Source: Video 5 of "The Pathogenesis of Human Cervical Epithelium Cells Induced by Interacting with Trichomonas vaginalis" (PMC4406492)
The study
The authors adapt the flagellated protozoan parasite T. vaginalis (strain ATCC 30236) and human cervical epithelial cells (line Z172) to one shared medium (DMEM:YI-S, 2:1), culture them together, and examine host cell morphology and gene expression in both partners.

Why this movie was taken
It is one of a set of time-lapse movies of Z172 cells co-cultured with live parasites, used to follow the shape of individual host cells. Single panel, greyscale Nomarski (differential interference contrast), so there is no fluorescent marker; contrast reflects optical gradients, not a stain. In the time-lapse experiments Z172 cells were transfected with pAcGFP1-Actin, but GFP is not shown here. The time-lapse figures used about 10 parasites per Z172 cell; this is probably, but not explicitly, the ratio here. The paper describes co-culture for about 10 h, but this movie's frame interval, duration and scale are not given. Nothing in the frames is labelled, and the paper does not say which bodies are parasites.

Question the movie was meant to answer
Does the morphology of Z172 cells change during co-culture with T. vaginalis, and if so, how?

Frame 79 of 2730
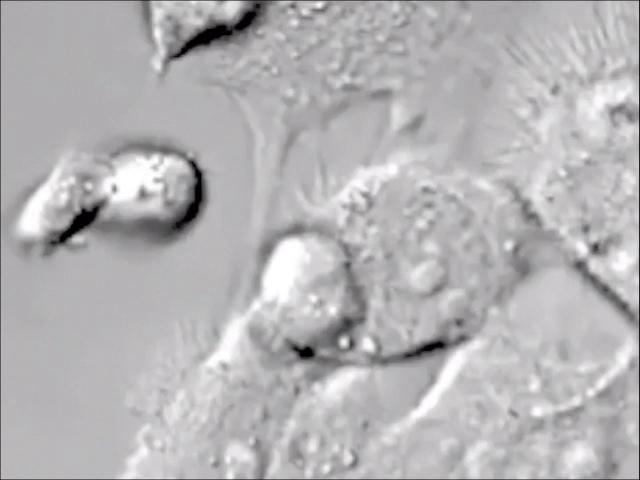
Z172 cervical epithelial cells are sharing a dish with a parasite that lives by sticking to such cells. The epithelial cells hold their flat shape by balancing actomyosin tension against adhesions to the substrate and to neighbours. In other work, T. vaginalis swims with its flagella, turns amoeboid on contact, and harms host cells through adhesion, secreted proteases and pore-forming proteins. The experiment asks whether, and how, living alongside it changes host shape.

At this point the host cells are mostly spread and attached. The central cell is broad and granular, with smooth rounded bodies inside that are probably nucleoli, and it meets its neighbours along distinct borders. The sheet is not sealed: smooth, organelle-free areas between cells are either bare substrate or very thin lamella. Fine spikes fringe several cells, and thin strands bridge the gap to the upper cell; these could be filopodia reaching out or retraction fibres left as edges withdrew, which one frame cannot settle.

The thick, compact bodies, one pressed against the central cell and a joined pair on open substrate, are probably parasites. No flagella are resolved, so rounded host cells remain possible. Contact may therefore already be established, without obvious collapse of the central cell.

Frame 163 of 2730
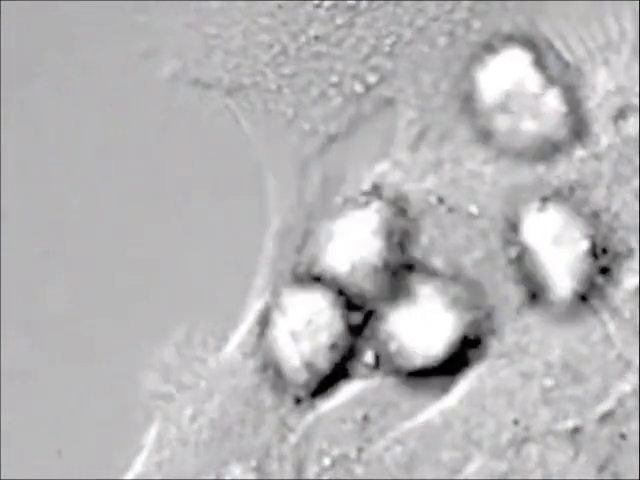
The thick bodies now behave like parasites that have found their host: those on open substrate leave early in the interval, while others arrive on the epithelial cells and mostly stay. This turnover strengthens the earlier parasite reading, although individuals cannot be tracked from the departing pair to the arrivals. Three bodies cluster over the central Z172 cell, and a fourth holds near its border with the right-hand neighbour, shifting shape but barely travelling. Such retention suggests adhesion; in other work, surface adhesins and parasite-parasite clumping sustain it.

The central cell's once-clear outline becomes hard to follow. It may be pulling in or thinning beneath the cluster, but the thick bodies hide much of it, and one could even be rounded host cytoplasm. The smooth gap to its right becomes granular, probably because a neighbour has spread into it. The surrounding cells remain flat and the strand to the upper cell persists, so I see no general detachment or lysis.

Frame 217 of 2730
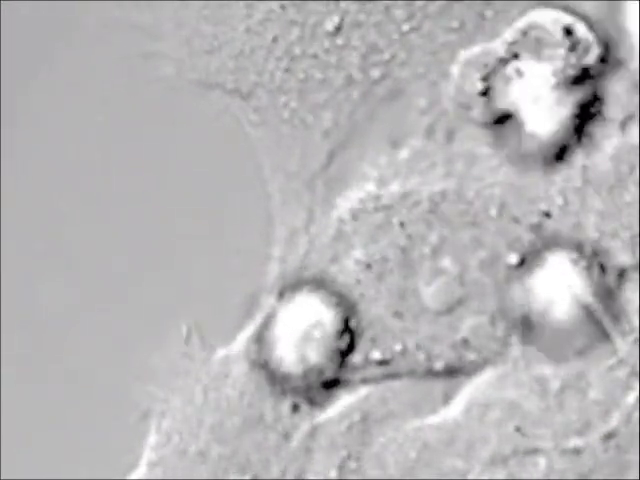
The parasite cluster over the central Z172 cell breaks up, so attachment here is reversible for some individuals and lasting for others. One body leaves early; a second stretches into a spindle as it moves off and is soon gone. The third stays at the cell's lower corner, where it meets its neighbour, and the body by the right-hand border also holds. Firm adhesion at cell margins could explain this, though two bodies are too few to show a preference.

Their departure exposes a central cell that is still broad, flat and granular, with a probable nucleolus and a stable, taut-looking lower edge. This weakens my earlier suggestion that it was pulling in: the bodies mainly hid it. Brief contact has caused no visible collapse or lysis.

Toward the upper right, bodies gather and press together, and by the end thin, flattened lobes surround a thick core. This fits a parasite turning amoeboid, with actin probably driving the spreading, but overlapping parasites or a host bleb remain possible.

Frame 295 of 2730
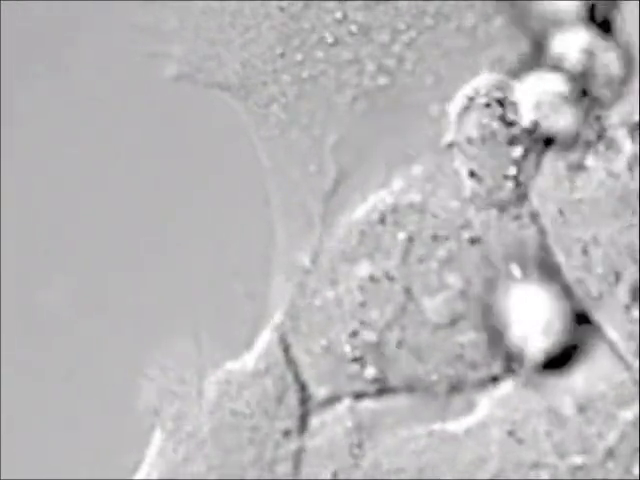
The parasite at the central cell's lower corner lets go about midway, so even prolonged attachment here is reversible. It uncovers a crisp three-way meeting of the central Z172 cell with its neighbours and a cluster of coarse granules, perhaps vesicles, which may simply have been hidden. I see no hole or lysis at that site.

Meanwhile the right-hand neighbour gains a sharp edge facing the central cell. In the paired actin-GFP movie of this field the central cell's labelled margin stops short of that line, so the edge belongs to the unlabelled neighbour, and a narrow smooth wedge lies between the two. The neighbour is probably thickening or drawing back its border under actomyosin tension; a focus shift could contribute. The central cell's upper-left margin also stands out more, but its footprint barely changes.

The lobed mass resolves into a flat, granular body and thicker rounded ones beside it, so my single amoeboid parasite with a thick core was probably overlapping bodies. The flat one creeps toward the newly sharp border, consistent with an amoeboid, adherent parasite, though a small host fragment remains possible.

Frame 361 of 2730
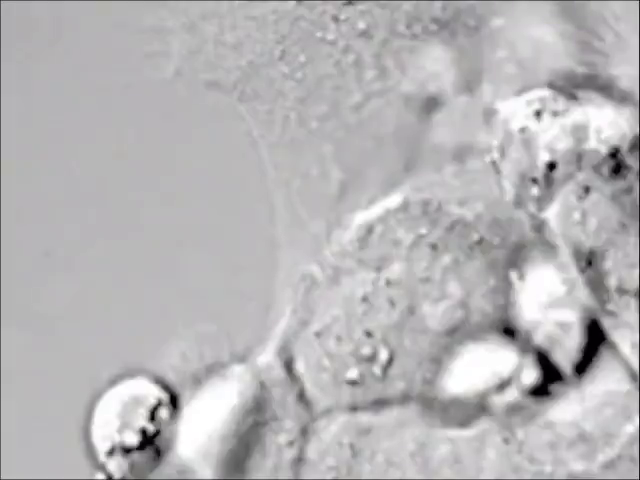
The parasites are probing and recruiting: new bodies land while the host cells still hold their shape. A free, tapered, granular body arrives beside the lower-left Z172 cell with hair-like filaments at its ends, probably flagella, which is the best evidence so far for a trichomonad. It turns and shifts at that margin, and a second body later settles beside it over the host cell.

The flat body near the junction of the central cell and its right-hand neighbour draws in and thickens, then points back into the junction. It is not simply creeping along the border, as I suggested; repeated amoeboid extension and withdrawal, probably actin-driven, fits better. Late on it lies in a larger granular mass, probably several parasites together, while another body joins the long-attached one at the central cell's lower right.

The central cell stays spread, with its upper-left edge a little more ridged. Its coarse granules, now in plain view, look larger and rounder, perhaps swelling or fusing vesicles, but one small cluster is not proof of injury.

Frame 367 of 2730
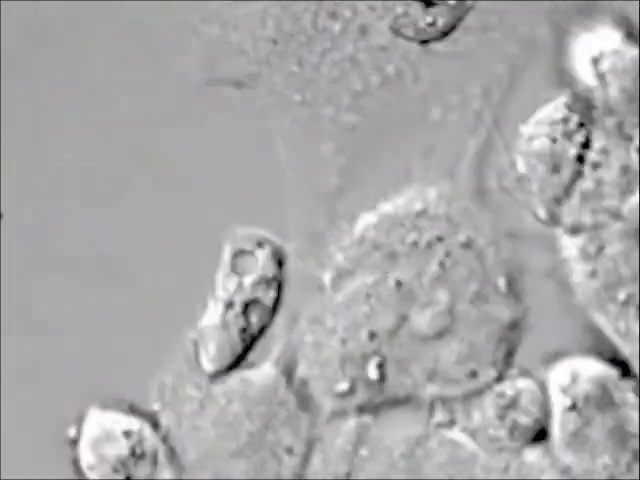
The recording skips to a later moment, and the epithelial sheet is more open: a smooth, organelle-free gap now lies between the central Z172 cell and its right-hand neighbour. The whole field changes at once, in the paired actin-GFP movie as well, so neither speed nor order can be read across the join. The central cell's actin margins have drawn in only modestly, narrowing it by about a tenth at mid-height, while its granules and probable nucleolus identify it as the same intact cell. A narrow wedge already lay outside its margin, so the gap probably reflects lost thin lamella, much of it the unlabelled neighbour's, as well as some contraction. Parasite proteases are a possible cause, but not shown. Fine strands across the gap's upper part may be retraction fibres.

The strand to the upper cell has also faded, from retraction, thinning or focus.

Parasites remain plentiful, with bodies wedged at the gap's lower end. One of them coincides with a very bright spot in the actin-GFP movie, so it may hold host material; related T. gallinae ingests host fragments (PMC10459183), but autofluorescence or host debris remains possible. An elongated parasite beside the lower-left cell contains large round vacuoles and is not bright.

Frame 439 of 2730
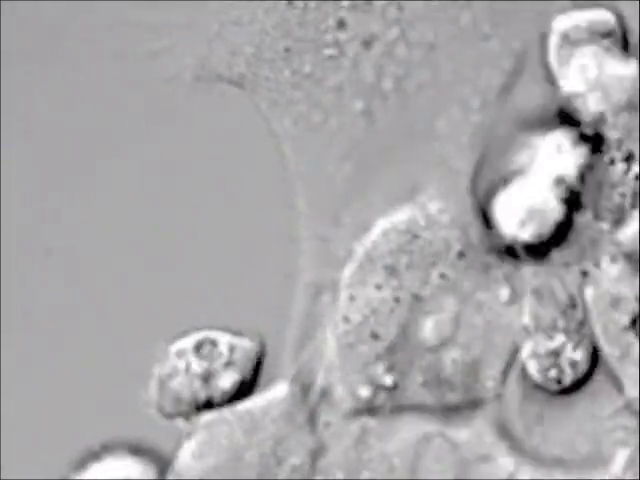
The gap between the central Z172 cell and its right-hand neighbour is partly filled again, but not by the central cell. In the paired actin-GFP movie its margins keep drawing in, by about a sixth of its width at mid-height, while unlabelled granular material spans the middle of the gap. A round parasite with a flattened tail settles there late on, so parasite bodies explain at least part of the bridge; thin lamella from the unlabelled neighbour could supply the rest. The smooth, curve-edged area below is not bare substrate: it carries label continuous with the lower-right neighbour, so it is that cell's organelle-poor edge.

The central cell's left margin draws inward and sharpens into a ridge, on the side where its actin is densest, which fits contraction there. The upper cell's free edge also becomes a clear concave arc, as expected of a tensed actin margin between anchored points. The host cells are reshaping without visible lysis.

The vacuolated parasite rounds up, shows hair-like processes that are probably flagella, then flattens against the lower-left cell, whose thin margin pulls back. A spindle-shaped body crosses between the central and upper cells and is gone by the end.

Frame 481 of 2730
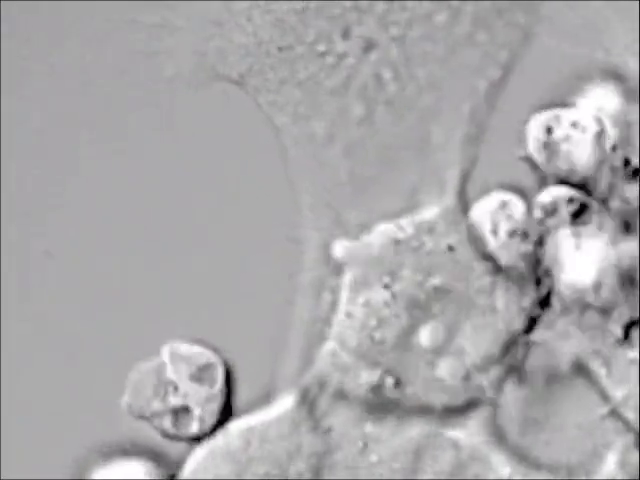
The central Z172 cell is remodelling its margin, and its contact with the right-hand neighbour largely re-forms. A dark, narrow seam replaces the upper part of the gap, above the smooth, rounded edge of the lower-right neighbour. The paired actin-GFP movie shows the central cell's main margin advancing only slightly, so most of the closure comes from the unlabelled side: the neighbour's lamella, packed parasites, or both. The granular body in the gap breaks into beaded, mobile material and then disappears; it carries no label, so it was not central-cell cytoplasm and was probably a flattened parasite.

At its upper-right corner the central cell does gain a small actin-positive lobe that overlaps a parasite, perhaps a protrusion around it, although label within the parasite is also possible. On the opposite side, the smooth dome becomes angular, with a ridged, nearly straight upper edge and, late on, a small knob that shifts to the corner. Actomyosin tension between anchored points could straighten the edge; the knob may be a bleb or ruffle. The coarse granules fade rather than enlarge, weakening my suggestion of vesicle swelling, though focus may contribute.

Parasites reshuffle and pack against the corner where the central and upper cells meet, deforming against one another. The vacuolated parasite rounds up, briefly shows a probable flagellum, and keeps a flat lobe. No host cell lyses.

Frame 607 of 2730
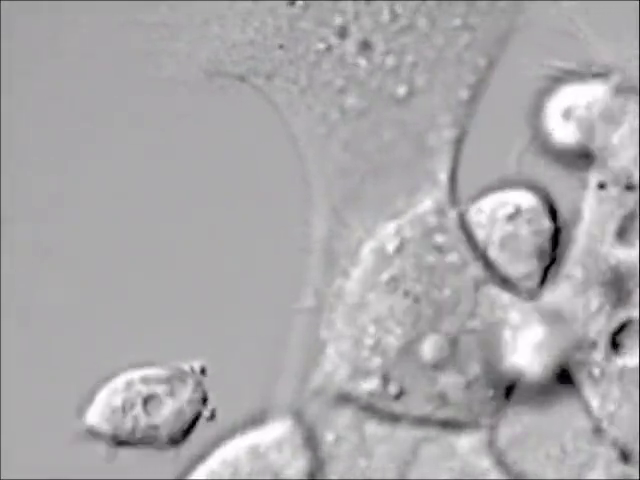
One parasite stays throughout in the notch where the upper and central Z172 cells meet, swelling in outline from a small oval to a broad teardrop whose tip points into the contact with the right-hand neighbour. Amoeboid spreading and adhesion could hold it there, though the notch may simply mould it. A second body stretches along that contact onto the smooth edge of the lower-right neighbour, then rounds up; by midway it is out of focus, probably lifting off. Below the teardrop the host cells still touch, and the paired actin-GFP movie shows the central cell's lower right margin advancing by about a tenth of its width, so here the host does spread back into contact.

The clearest amoeboid behaviour so far comes beside the vacuolated parasite. A visitor touches it, spreads a broad, scalloped front with a narrow trailing tail, pulls free and becomes compact; a long filament, probably a flagellum, then trails from a body at that side. Fast actin-driven crawling fits, and flagellate and amoeboid forms seem readily interchangeable. The vacuolated parasite itself later becomes spindle-shaped and draws away from the lower-left cell, whose upper corner rounds and pulls back slightly.

The central cell's knob vanishes early and its ridged edge softens into a sloping curve, so that tensed shape was transient. Granules become prominent again here and in the upper cell; vesicle build-up or focus could explain this.

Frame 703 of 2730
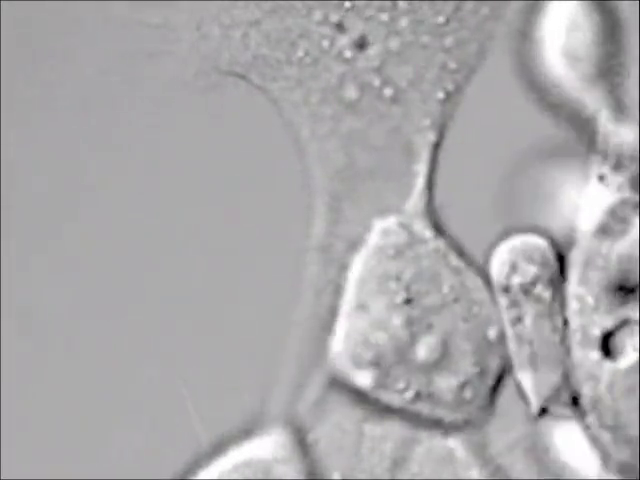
The central Z172 cell is compacting and separating from its right-hand neighbour again. Its sloping left side steepens into a ridge, its right side becomes a clean, thick margin and its mid-height width falls by about a tenth. In the paired actin-GFP movie a dense actin patch behind that left ridge grows markedly at the same time. With the nucleolus-like body and granules retained, this fits contraction of a living cell, probably actomyosin tension outpacing adhesion. The upper cell's adjoining edge draws inward and gathers into a tapered, taut-looking cord anchored near the central cell's apex.

Parasites occupy the opening channel through most of this. The teardrop body leaves the notch early, so it was only a temporary occupant. Others then replace it: a round-headed body with a flattened tail, later two bodies end to end, and finally a club-shaped one filling the cleft. Parasites may pry the cells apart or cleave junctions, or simply enter space made by host contraction; the order cannot separate these.

The vacuolated parasite, probably the same one, extends a tapered process to the central cell's lower-left corner and then presses its body against the cell's left margin; soon afterwards a thick body lies over that side and is gone. No lysis shows at the contact.

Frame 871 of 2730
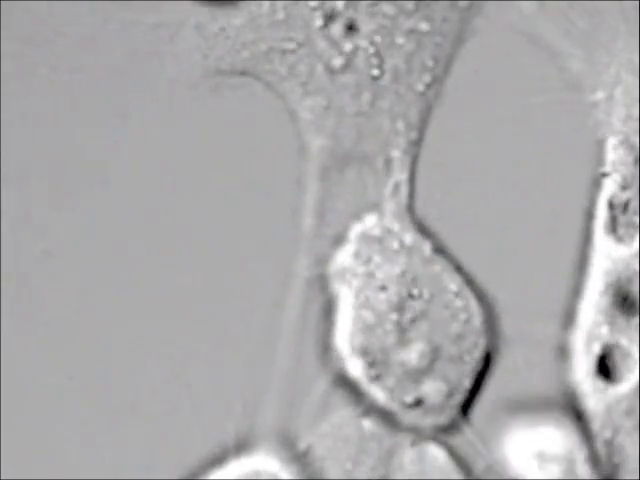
The central Z172 cell and its right-hand neighbour keep separating even after the parasites leave the channel. The club-shaped body goes first, other bodies then pass through or over the gap, and it continues to widen while largely empty. This weakens the idea that parasites pry the cells apart: sustained host contraction against weakened adhesion fits better, and the dense actin patch on the central cell's left side persists in the paired actin-GFP movie. Protease damage done earlier could still contribute.

Early on, a granular parasite over the lower-left cell is itself intensely fluorescent in that movie, unlike most of the others. It may contain ingested actin-GFP from a host cell, but autofluorescence is not excluded and where it fed, if it did, was not seen.

Once the channel clears, a faint thread links the two cells, and the neighbour's margin is drawn to a point there. The point later flattens as the neighbour's edge becomes thick and straighter, probably because a last tether yields.

The central cell narrows further into an almond shape, and its smooth upper-left margin turns lobed in the second half. Small blebs, where pressure lifts membrane from a contracting cortex, or ruffles could explain this. The upper cell's taut cord loosens into finer strands, while its left-hand process thins to a straight cable toward the lower-left cell. Retained granules argue against lysis.

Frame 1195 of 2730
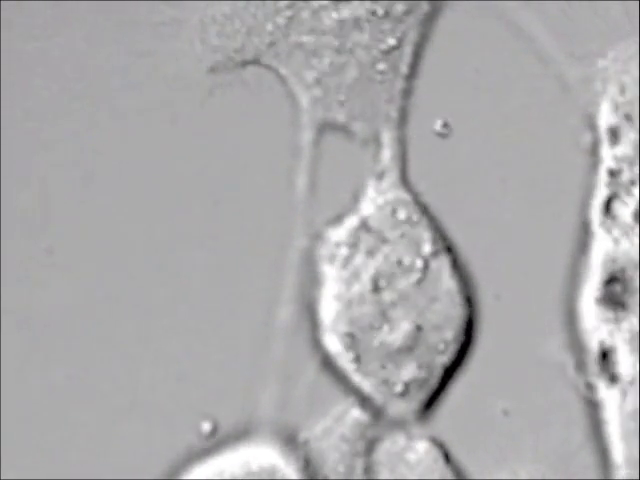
The central Z172 cell settles into a compact spindle held between its remaining attachments, although parasites still visit. Early in the interval a tapered parasite stretches across the lower gap, touching the central cell's lower end with one tip and the right-hand neighbour with the other. It then rounds up, keeps a short process on the central cell, and lets go. Out-of-focus bodies also appear repeatedly over the upper cell, and tiny paired bodies, perhaps bacteria or debris, drift in the gap. For most of the interval, though, no large parasite touches the central cell, so its shape does not need continuous visible contact; earlier damage or secreted factors could contribute.

The cell's lower end tapers to a narrow attachment, and its upper-left margin stays uneven, with lobes that shift rather than grow, which fits blebs or ruffles better than progressive breakdown. The dense actin patch beneath that margin shrinks in the paired actin-GFP movie while the spindle persists, so the strongest contraction may be passing.

Above, the upper cell's thin web draws back to a sharp arch, leaving a clear window between cord and cable. The gap to the right-hand neighbour widens modestly and then partly narrows, as the neighbour slims below its bulging, vacuolated middle. Granules persist, without visible lysis.

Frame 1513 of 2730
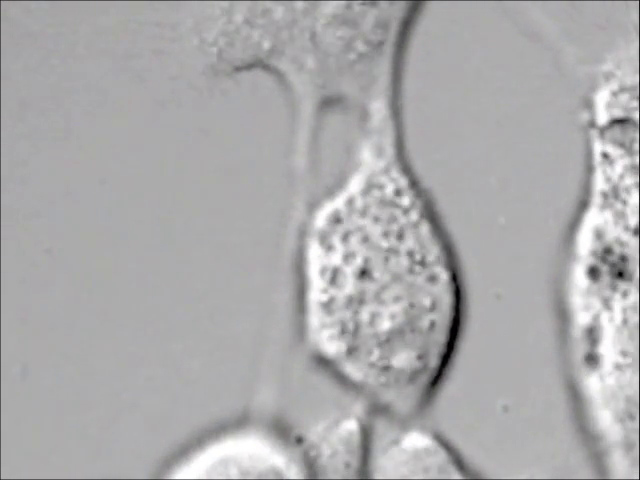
The central Z172 cell has nearly stopped reshaping and is now changing inside. Its cytoplasm fills with small, round, vacuole-like bodies: a few near the upper-left side at first, fewer on view for a while, then many through most of the cell by the end, partly masking the probable nucleolus. Swollen endosomes or lysosomes under stress could look like this, as could lipid droplets. Nothing identifies their contents, and a focus shift may exaggerate their number. Over the same interval its dense actin patch disperses in the paired actin-GFP movie, and its fluorescence falls by about a quarter relative to the upper cell, which stays bright. Bleaching alone should not single out one cell, so actin loss or disassembly is likely.

The spindle keeps its cord and narrow lower attachment, and the gap to the right-hand neighbour barely changes, so separation has stalled, probably because tension and the remaining anchors balance. The upper-left margin is still indented midway and smooths only late.

The neighbour gains a large vacuole in its upper part and fills out lower down, while fine fibres at its lower margin disappear early. Parasites are few: one passes near the neighbour early, and later a tapered one touches the upper cell's cord, above the central cell, and leaves. None rests on the central cell as it vacuolates, so sustained visible contact is not needed. Intact outlines show no gross lysis.

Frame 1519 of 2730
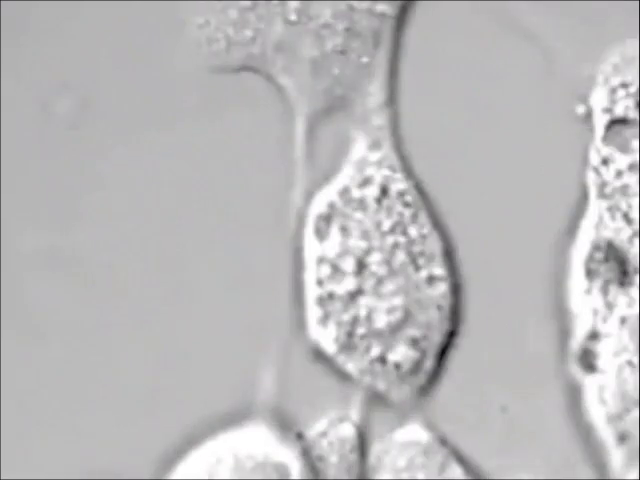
The Z172 cells hold their overall arrangement across a break in the recording. The whole field changes at once, the background brightens, and label in both the upper and central cells dims together in the paired actin-GFP movie, so the microscope was probably paused, refocused or reset; how much time passed is unknown. Within the central cell the many small, dark-centred bodies now read as coarser, brighter, irregular clumps plus an oval vacuole near its upper-left margin, and in the right-hand neighbour clustered dark spots read as two bigger vacuoles. Vesicles may have swollen or fused in the missing time, but changed focus would alter their look in the same way, so I take no step in vacuolation from this join. What it does tell us is that the crowding survives a refocus and is unlikely to be only a focus artefact.

The central cell keeps its spindle outline, cord and lower attachment, and its fluorescence relative to the upper cell is unchanged. The gap to its neighbour stays about the same. Above, the upper cell's web dips slightly into the window between cord and cable, perhaps as lamella re-spreads. No parasites are evident, and intact margins still show no gross lysis.

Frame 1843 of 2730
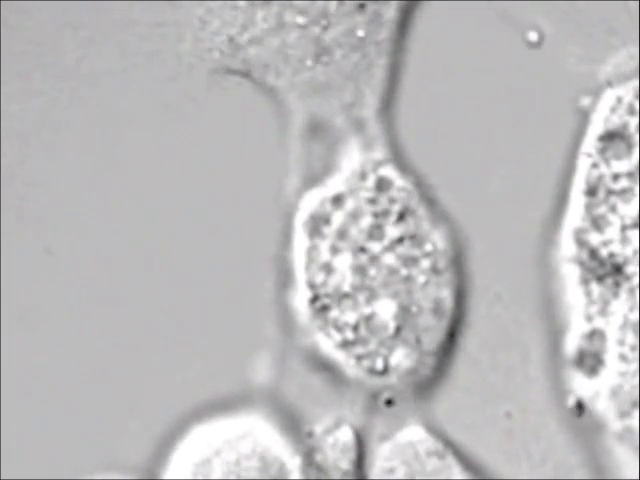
The vacuole-filled Z172 cells are slowly rounding up, so the balance of tension and anchors I called stalled is shifting again. The central cell's spindle broadens and shortens into an ovoid as its lower end draws up. The right-hand neighbour also bulges sideways while its top lowers, so the gap narrows slightly without renewed contact. Weaker anchorage under steady cortical tension would explain both; osmotic swelling could add to it.

Thin cytoplasm persists around the thick bodies. Between cord and cable, the upper cell's web fills most of the window, supporting my suggestion of lamella re-spreading, and the cable blurs into what looks like a thin sheet.

Discrete round vacuoles become clearer in the central cell's upper half. The neighbour's upper vacuole persists and its lower one enlarges modestly, which is hard to attribute to focus alone. Late on, tiny round bodies drift past or touch the cells; they are much smaller than the earlier parasites and are probably debris or shed vesicles. Margins remain intact.

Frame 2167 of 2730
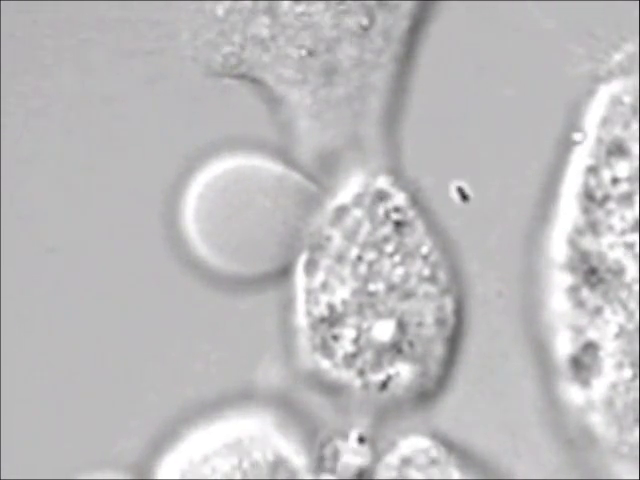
The central Z172 cell is losing control of its surface: a large, smooth bleb balloons from its upper-left shoulder. It begins almost at once as a tiny knob, inflates quickly to a rounded dome, and then holds nearly the same size for more than a hundred frames. Around the middle of the interval a second bulge lifts beside it, leaving a crease, and the merged bleb swells until it reaches roughly four-fifths of the cell's width. Membrane probably comes off the actin cortex in each step, letting internal pressure push fluid outward, since granules and vacuoles stay behind.

Healthy blebs usually rebuild a cortex and retract, but this one never does. The paired actin-GFP movie shows faint, even label inside it, as expected of leaked-in cytosol, while the cell body keeps dimming relative to the upper cell. With little shrinkage of the body, water entry is likely, pointing to swelling injury rather than contraction alone. Parasite pore-forming proteins could cause that, but energy loss or late stress would look similar. The bleb's margin remains unbroken, though slow leakage cannot be excluded.

Between the lower neighbours, the small cell or process breaks into shifting bubble-like bodies, perhaps also blebbing. A tapered granular body, probably a parasite, passes near the right-hand neighbour without touching the bleb. Intense fluorescence accompanies it or the small bodies beside it, perhaps host material.

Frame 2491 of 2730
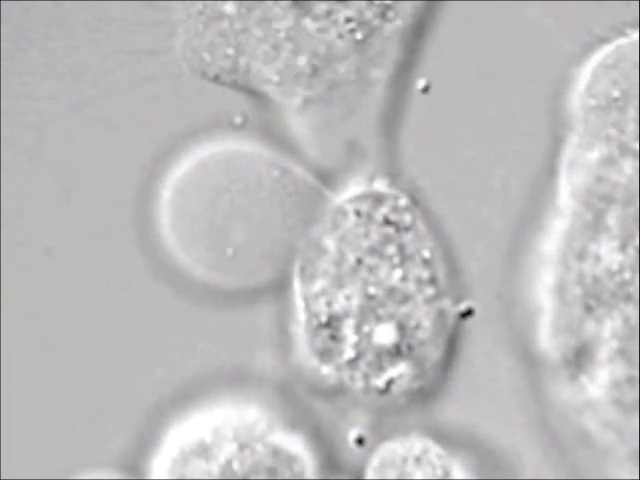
The central Z172 cell is now losing its contents as well as swelling. The bleb widens steadily by about a fifth and never retracts, and the cell body barely shrinks, so water entry fits better than fluid merely squeezed out by contraction. In the paired actin-GFP movie the bleb's label first rises and then fades, and the cell body's label drops by more than half relative to the upper cell, which remains clearly fluorescent. Loss from both compartments of one cell points to a leaking membrane, more than bleaching would explain; protein breakdown inside the cell could add to it. The outline and granules persist, so this is leakage without visible rupture: an unbroken outline does not prove a sealed membrane. The bleb's rim looks less contrasted, as diluted contents would produce, and a few tiny specks appear in or on it late.

Injury signs spread to other cells. The right-hand neighbour's vacuoles lose definition and its top fills into a smooth dome with a lobed side, perhaps early blebbing. The bubble-like remnant between the rounded lower cells shrinks from view, leaving a clearer gap below the central cell. The upper cell, by contrast, remains spread and pushes granular cytoplasm into its web.

A thick body trailing a long filament over and beside the bleb, probably a parasite, passes briefly; growth began earlier and shows no jump. A tiny two-lobed rod pivots at the central cell's margin, so some small bodies may be bacteria rather than debris.

